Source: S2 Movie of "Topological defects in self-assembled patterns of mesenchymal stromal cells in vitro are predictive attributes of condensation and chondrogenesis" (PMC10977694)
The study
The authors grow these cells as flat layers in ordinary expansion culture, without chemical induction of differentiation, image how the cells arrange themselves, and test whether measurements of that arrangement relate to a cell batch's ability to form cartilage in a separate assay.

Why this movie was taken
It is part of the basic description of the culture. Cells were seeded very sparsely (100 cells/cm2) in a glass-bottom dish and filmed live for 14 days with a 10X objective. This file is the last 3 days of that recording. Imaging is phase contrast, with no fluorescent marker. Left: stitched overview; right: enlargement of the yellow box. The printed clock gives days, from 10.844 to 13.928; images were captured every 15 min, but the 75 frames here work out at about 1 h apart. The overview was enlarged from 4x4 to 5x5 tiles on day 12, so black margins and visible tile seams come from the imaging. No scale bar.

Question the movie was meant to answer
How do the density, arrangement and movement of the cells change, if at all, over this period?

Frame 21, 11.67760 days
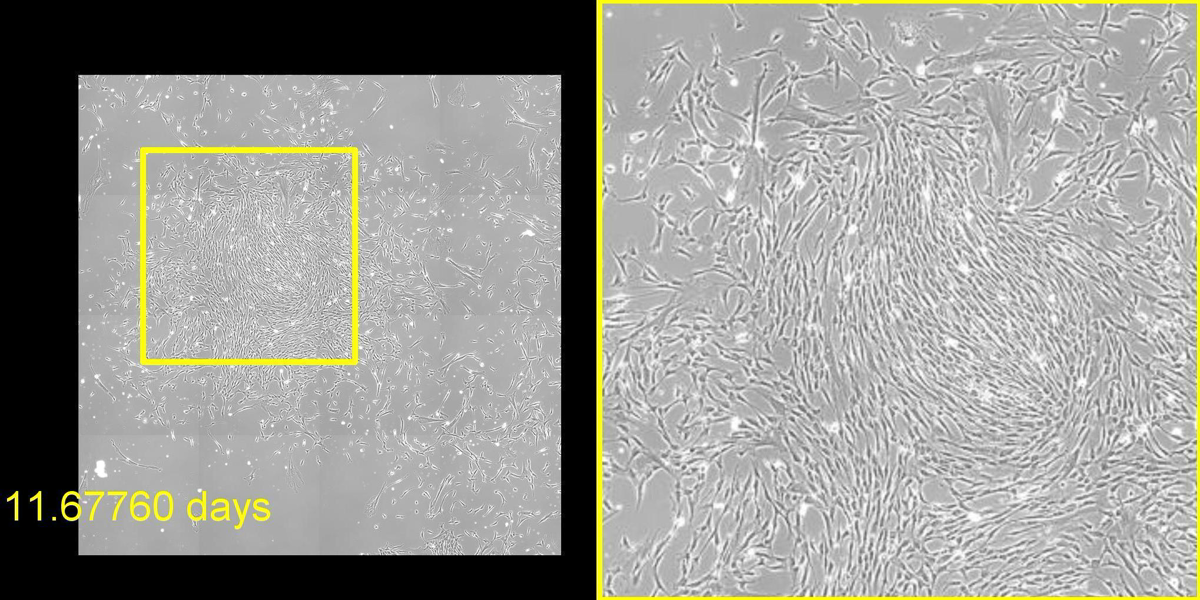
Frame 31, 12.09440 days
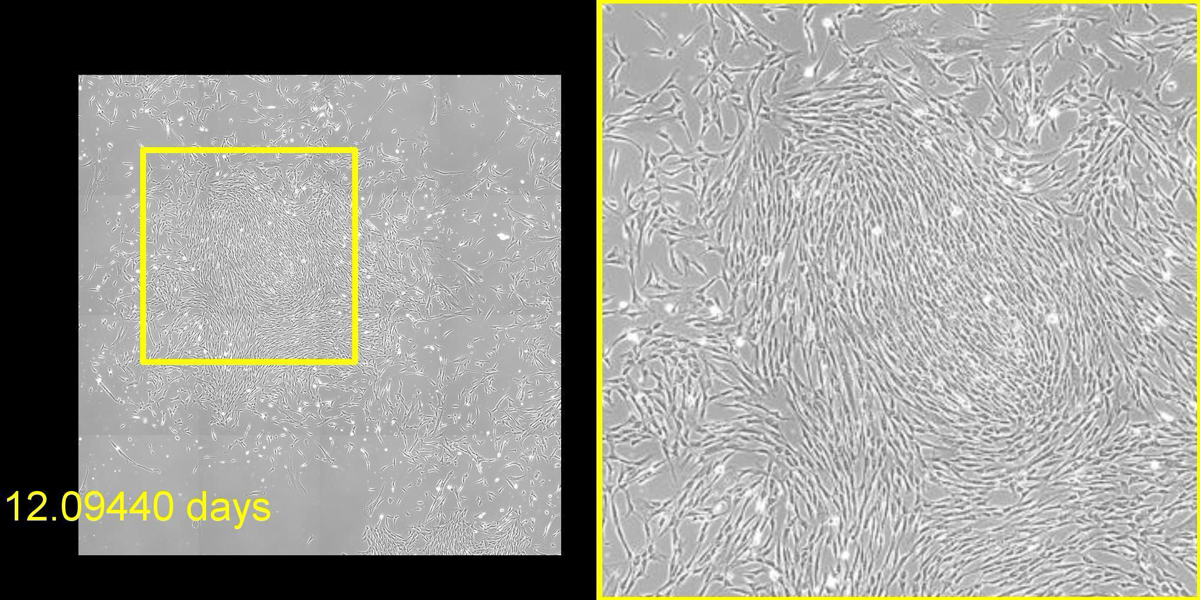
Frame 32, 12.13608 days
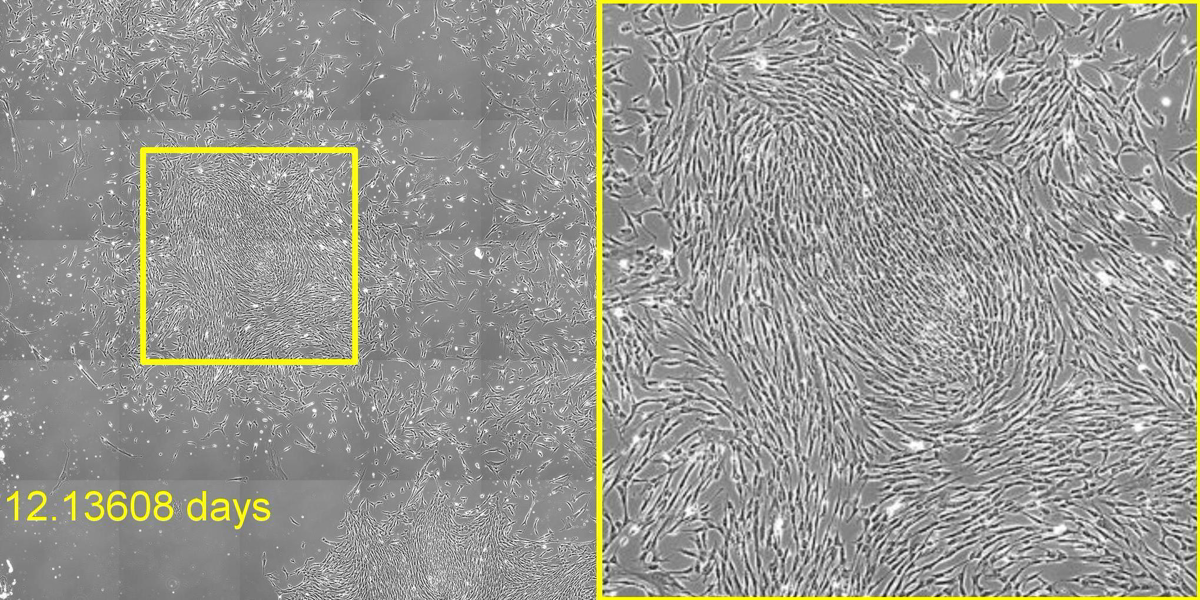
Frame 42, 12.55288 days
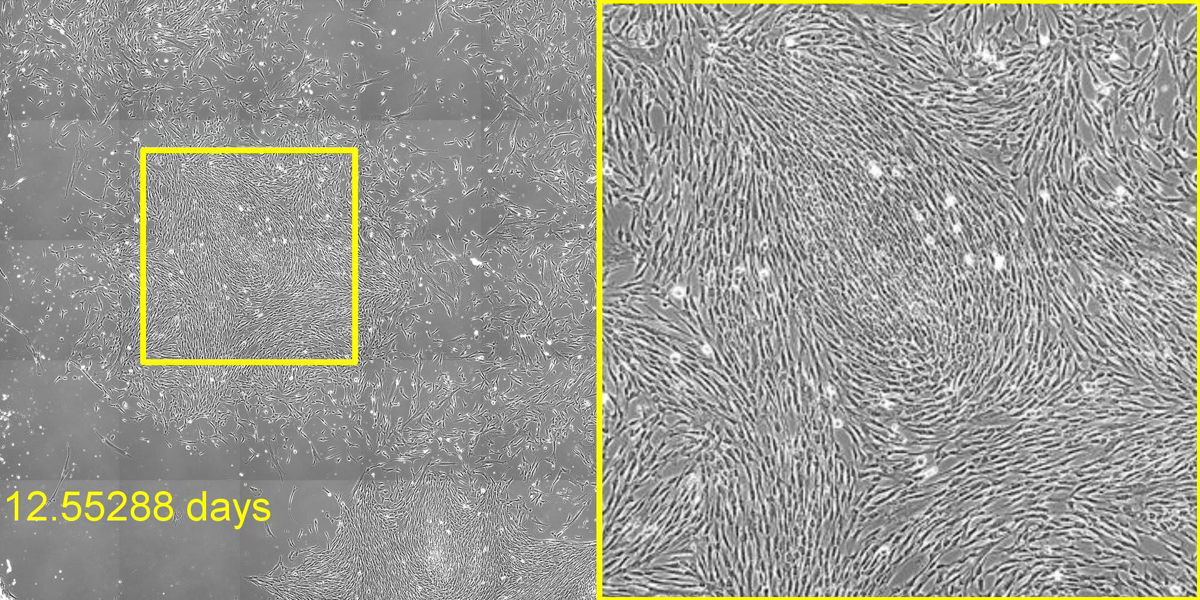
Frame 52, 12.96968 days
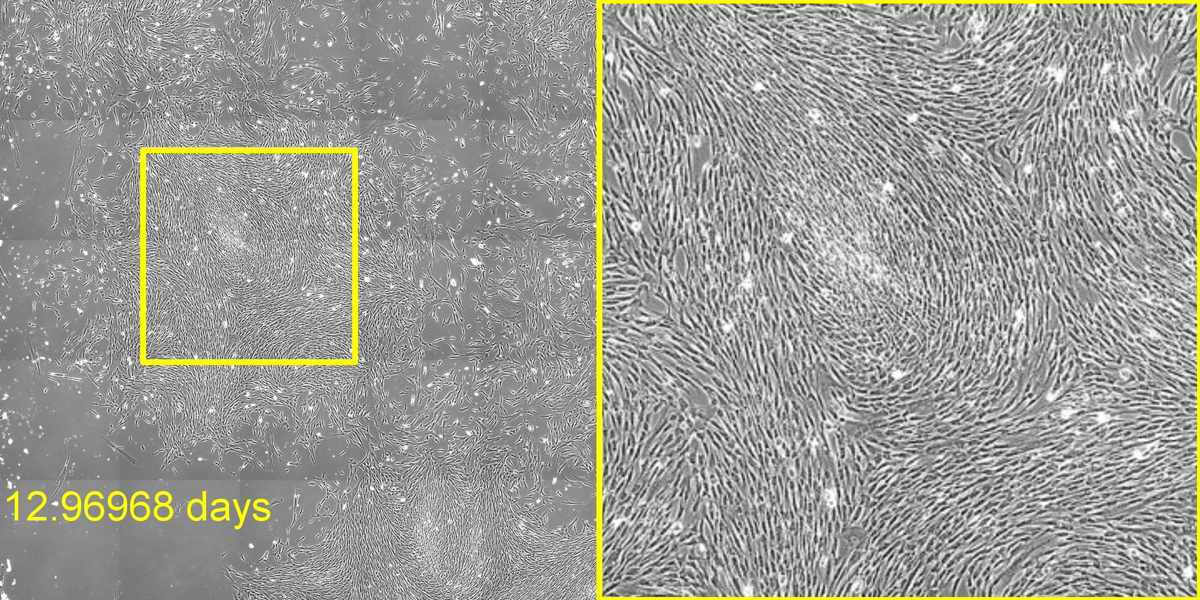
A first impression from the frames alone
A faint phase-bright patch sits at the +1/2 head before the lasting bright core appears, so the core may start there and travel tailward. Seen: from about day 12.05 to 12.55 a small, grainy, slightly brighter patch lies inside the rounded lower end, where cells wrap around like a comet head. Near day 12.68 (frame 45) one bright patch lies at the lower end and another farther up the axis. By frames 47-53 one larger bright core occupies the upper position. The earlier notes treat the core as starting at the domain centre from day 12.68. Established: in other spindle-cell sheets +1/2 defects collect cells and can start second layers. Inference: crowding may begin at the defect head and then be carried along the axis, or the first patch may fade and an independent one form. The frames do not decide, because mitotic bodies near the lower end also brighten it.

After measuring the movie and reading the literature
Cell clump forms behind swirl tip, drifts away
In one crowded sheet of human marrow stromal cells, a faint bright patch appeared just behind the rounded tip of a comet-shaped swirl, and the brightness moved along the swirl's tail and grew into a lasting bright clump that was still there after the swirl tip could no longer be detected.

The cause could not be tested: this movie has no nuclei, height or independent repeat, and the flow test I first relied on came out against me.

Spindle-shaped cells form aligned domains; where alignment turns round like a comet's tip there is a +1/2 defect. The source paper reports cell clusters at such sites in fixed wells. The first reader asked whether the lasting bright core here began at one.

The early patch is real from about frame 33. It survives tile correction and masking of round bodies and its two lobes are the most persistent of 46 maxima. Frames 30-31 do not resolve it. It does not sit on the defect: in 18 of 18 frames it is 44-74 px to the tail side.

The brightness then moves tailward. With static seams cancelled it forms a ridge moving about 6 px/h, and the differently sampled S1 version of the same recording shows the same advance. A weaker upper patch exists from frame 38, and one peak remains by frames 50-52. The early front is not clean: three neighbouring positions brighten in the same frame.

Are they the same cells? Partly. In resampled traces of this one domain, 31 of 40 from the early patch end inside the core, in its trailing half; 40 of 40 from just ahead of the patch end near its middle; 0 of 120 control traces do. Only 8 of 40 from the upper patch end inside, most overshooting, so I no longer say two groups of cells merge. My earlier claim of converging flow is withdrawn: its uncertainty includes zero and parallel axes look similar. One early flow spot check also failed, and a fine-texture count found no excess at the patch.

The +1/2 meets a -1/2. At two smoothing scales none is found near the core in 16 of 16 late frames; at the finest, in 10 of 16, because it lingers until frame 65. I earlier understated the movement of other defects: one -1/2 travels about 90 px to meet the +1/2, while two shift only about 20 px, so drift remains unlikely.

One of one other aggregate examined in the overview also moves tailward. S1 is no repeat.

Stills in Fig 2, S1 and S3 Figs already draw clusters tailward of the mark. In C2C12 sheets accumulation occurs at stationary defects and layers slide along the tail. What is left as new is the time course in stromal cells: a patch trailing a moving defect and outlasting it, in one domain.

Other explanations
1. Two independent patches, the upper becoming the core (about 0.15). For: upper peak exists from frame 38. Against: its traces mostly overshoot the core, 8 of 40 inside, and the early ridge shows no fading.
2. A bright zone that spreads tailward through cells largely not from the early patch (about 0.15). For: core peak traces to the zone between patches (40 of 40); early cells reach only the trailing half. Against: 31 of 40 early traces are still inside.
3. An upper layer sliding over the tail (can coexist; about 0.15). For: the ridge moves about 6 px/h against axis cell speeds of up to 5.7, mostly 1.5-5. Weak: the ranges nearly meet and there is no height data.
4. Division in place: few bright bodies at the patch, but not excluded as a source of cells.
5. Artefact (about 0.05): survives tile correction, time differencing and masking; off-axis kymographs lack it.

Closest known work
PMC10019763 (Crisscross multilayering of cell sheets; opened by passages), nearest. Same: contractile spindle-cell sheet, +1/2 defects moving tail-first and annihilating with -1/2, accumulation at +1/2, then cells migrating over the tail. Differs: there bilayers start at stationary defects after moving ones have gone, with layer data; here the bright patch trails a moving defect.
PMC10977694 (source, opened): same cells, static association with defects, clusters drawn partly tailward.
PMC13473582 (marrow stromal colonies by time-lapse): search listing only, not opened.
LEFT AS NEW: the time course in human marrow stromal cells, i.e. a patch trailing a moving +1/2 and still present after that defect is undetected, in one domain.

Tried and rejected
Converging flow as cause: failed its bootstrap and parallel-axis control. Joining of cells from two patches: 8 of 40 upper traces in the core. Raw brightness maps: dominated by a seam. Fine-texture count as cell density: no excess at the patch. First tracing with static pattern left in: unreliable beside seams. Flow spot check at (215,200): failed. Defect loss at the second aggregate: detections flicker, not claimed. Searches 22, 23, 27, 28, 34 gave nothing closer.

